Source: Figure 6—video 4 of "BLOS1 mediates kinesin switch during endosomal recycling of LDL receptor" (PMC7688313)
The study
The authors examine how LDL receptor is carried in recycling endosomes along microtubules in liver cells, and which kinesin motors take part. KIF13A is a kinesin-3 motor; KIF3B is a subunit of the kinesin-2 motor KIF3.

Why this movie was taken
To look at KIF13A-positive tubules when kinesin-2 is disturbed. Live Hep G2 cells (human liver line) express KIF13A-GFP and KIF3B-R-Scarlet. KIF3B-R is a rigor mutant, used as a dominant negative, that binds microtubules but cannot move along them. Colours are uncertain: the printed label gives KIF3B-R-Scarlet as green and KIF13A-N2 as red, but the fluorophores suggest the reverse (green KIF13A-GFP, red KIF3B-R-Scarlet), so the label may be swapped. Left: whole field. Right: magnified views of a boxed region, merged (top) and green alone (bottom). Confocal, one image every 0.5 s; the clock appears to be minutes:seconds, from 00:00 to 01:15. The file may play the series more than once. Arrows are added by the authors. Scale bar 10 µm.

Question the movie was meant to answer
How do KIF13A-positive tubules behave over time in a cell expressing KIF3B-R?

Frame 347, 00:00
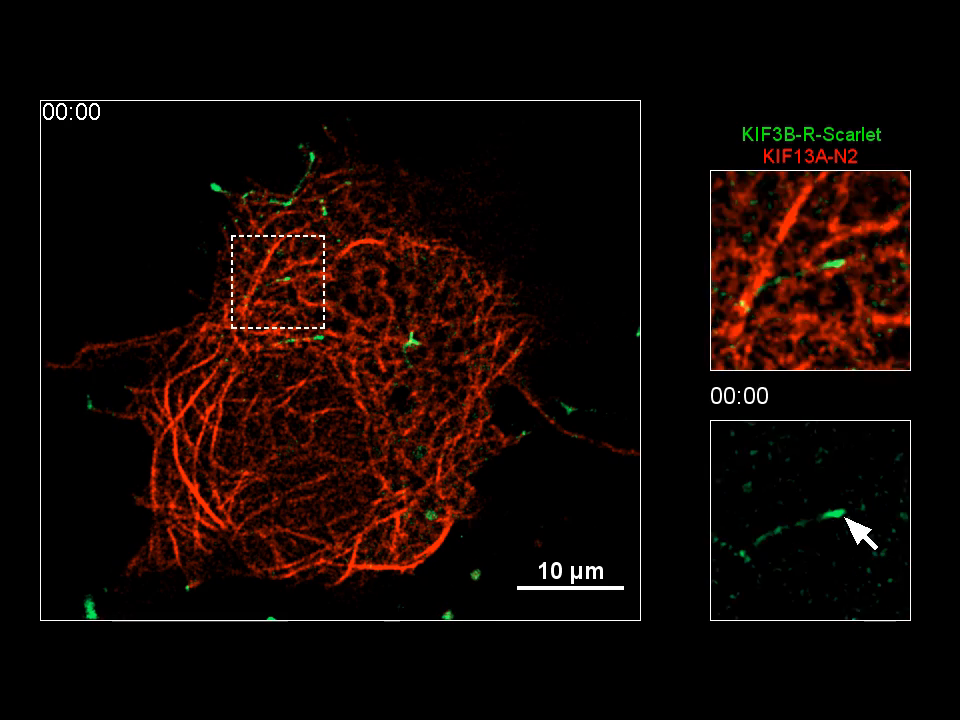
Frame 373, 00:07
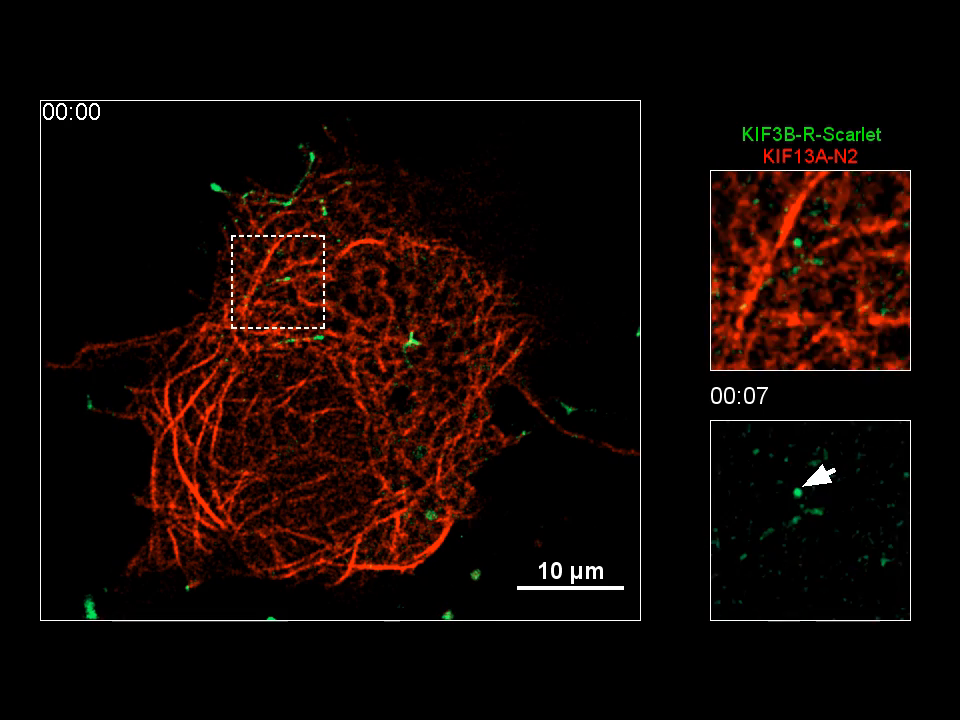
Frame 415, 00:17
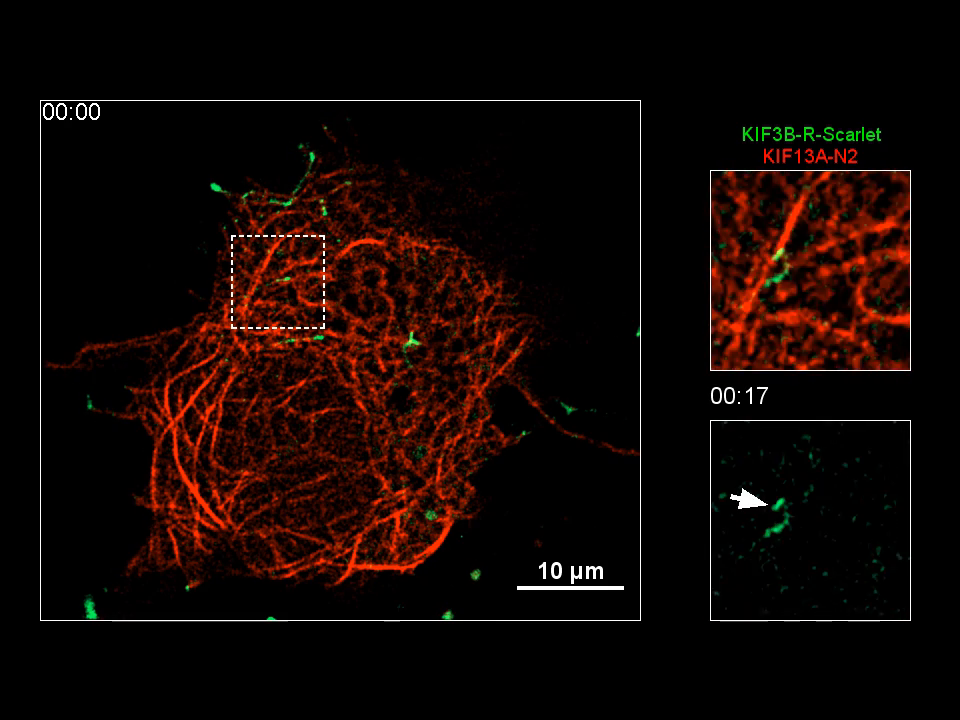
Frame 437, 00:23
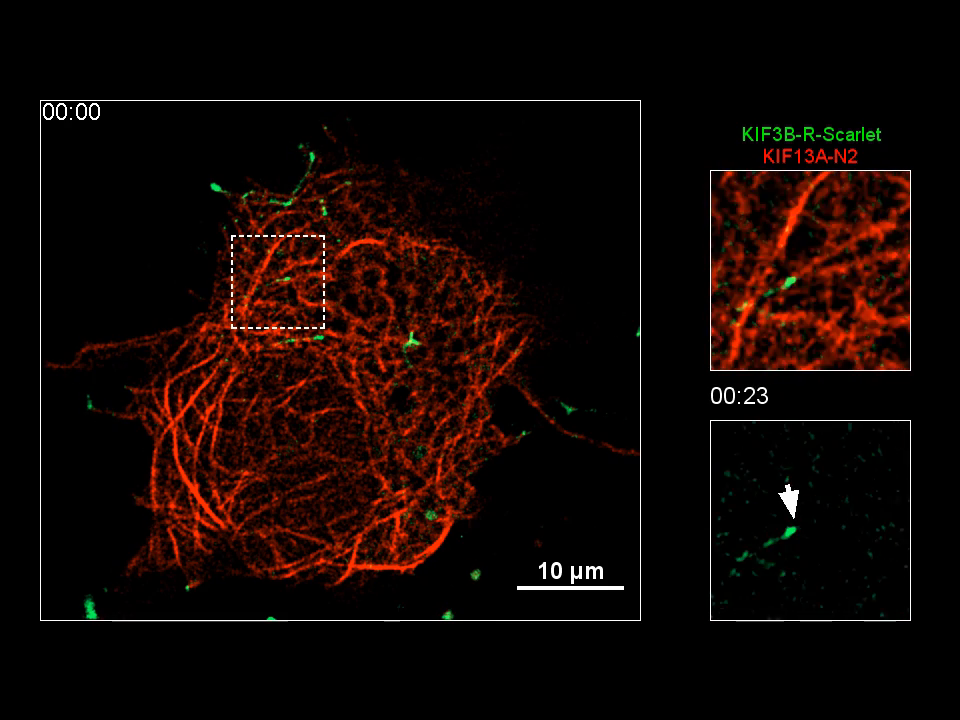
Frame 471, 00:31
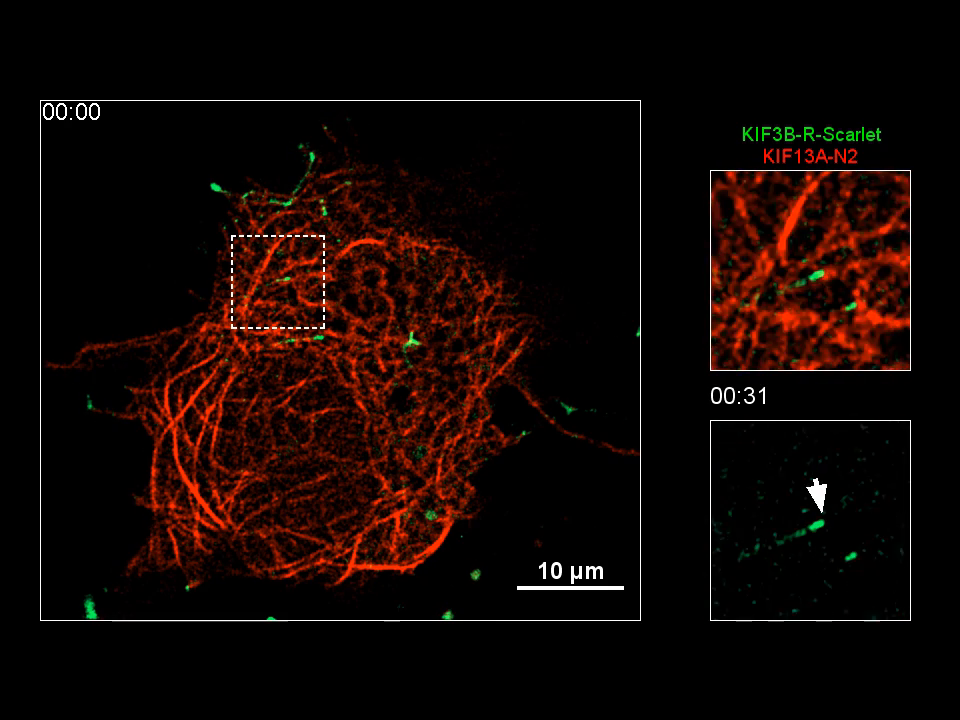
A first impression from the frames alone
The tip repeatedly stops and gives way near one limit. Seen: the tip reaches almost the same position at about 00:02, 00:38 and 00:49 (within about 0.4 µm) and retreats each time. Between the first and second visits the tubule had changed its leading end and folded up beside the bundle. Established: motors pulling a membrane tube work against membrane tension and can detach under load. Inference: the limit could be a maximum length set by a tethered base, the end of a usable track, or a local obstacle such as bound KIF3B-R. Three visits in one tubule make it suggestive, not proven.

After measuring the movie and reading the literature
Membrane tubule shuttles; no fixed limit shown
In one liver cell, one motor-coated membrane tubule repeatedly grows slowly and shrinks back, as the authors report, but its few turning points are no more alike than chance back-and-forth motion would give, so a fixed stopping point is not shown.

The claim needs turns tighter than chance, and a way to separate tether, track end and obstacle. The first came out against it; the second cannot be run, because the tubule's base is unresolved and single microtubules are not visible.

KIF13A pulls recycling-endosome membrane into tubules along microtubules. Here a rigor kinesin-2 subunit, KIF3B-R, coats what appear to be microtubules, and one boxed tubule advances and falls back. I followed its tip through all 150 inset images; none is repeated and drift is at most 0.07 µm. The tip turned at 4.24, 3.79 and 4.15 µm, within 0.46 µm, close to what the first reader saw. A fourth run turned at 3.57 µm, widening the spread to 0.67 µm, and the first arrival was not filmed. Extension ran at 0.10-0.22 µm/s and the two largest retractions at about 0.5 µm/s.

A fixed limit is not supported. Resampling the measured steps gave three turns at least this close in 21-41% of runs, and four in 17-34%. Simulated tracks with a sharp limit were caught in 60 of 60 cases, but with a soft limit (SD 0.25 µm) in only 24 of 60. A sharp stop is therefore unlikely, while a soft one remains open. In the same cell, 0 of 3 other tubule tips examined bounced repeatedly at a limit. In a KIF3A-knockdown cell, one tubule turned near 9.3 µm and later regrew to 11.1 µm; that is another cell and condition, so it shows only that such turns need not recur at one place. The red signal continues past the turning zone, and the tip passes the clearest crossing band before turning, which speaks against a track end and shows no obvious obstacle.

The source paper already reports the movement: this movie's legend points to repeated forward and backward movement, and the text describes it after kinesin-2 loss. Figure 7b counts retractions at tubule encounters and Figure 8 proposes intersections as the hurdle. No figure I opened shows KIF13A tubules with KIF3B-R. In vitro, kinesin-pulled tubes also retract and extend again, and a review invokes a KIF13A-dynein tug-of-war on recycling tubules.

I conclude, at about 70%, that this is ordinary extension and retraction already in the paper. What is seen is one tubule with four turns; the cause of the turns is untested. More tubules, many more turns, a labelled base and resolved tracks would be needed.

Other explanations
1) Local obstacle or microtubule intersection, the paper's model (about 14%). For: turns cluster loosely; the paper plots more retraction at tubule encounters in KIF3A-KD. Against: the clearest red band crossing the path, at about 4.3 µm on the kymograph, is passed before turns at about 4.9-5.4 µm. Single microtubules are unresolved. 2) Maximum length from a tethered base (about 8%). For: shaft leads back to the bundle; fast retraction. Against: turning length varies. Not testable: base unresolved. 3) Tip riding a dynamic microtubule end (about 5%). For: sawtooth; kinesin-pulled tubes can follow growing ends in vitro. Against: 0.10-0.22 µm/s is slower than the EB1 rate of about 0.37 (printed 'mm/sec', presumably µm/s), and the red pattern does not follow the tip. 4) End of usable track (about 3%). Against: red signal continues beyond the turns. Drift and repeated images are excluded.

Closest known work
Nearest: PMC7688313 (source, opened in passages and sections): same cell and same forward-backward movement; it does not measure where turns fall. Left as new: only a negative measurement of turn spacing in one tubule. PMC7090928 (opened in passages): in vitro tubes with kinesin-1 follow growing microtubule ends, 'occasionally retracting and extending again'; different motor, no kinesin-2 block. PMC9081326 (opened in passages): review proposing a KIF13A-dynein tug-of-war in recycling-tubule extension; no turn positions. PMC10662051 (search opening only): vesicles with dynein and KIF16B reverse without regulators. PMC4557341 (search opening only): KIF1A pulls tubes in vitro.

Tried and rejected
Tests that could not be run: constant length versus constant position (base unresolved); laser cutting; labelled microtubule ends; motile KIF3B comparison. Drift and duplicate images rejected as causes. Search for an obstacle in the red channel at the turning zone: none stood out. My first two automatic trackers for the KIF3A-KD tubule failed (a check stopped at gaps in the dim shaft; a check returned zeros); a gap-tolerant tracker gave consistent values at thresholds 25 and 30 but failed at 40, where the shaft is too dim. It agrees with the kymograph seen by eye.

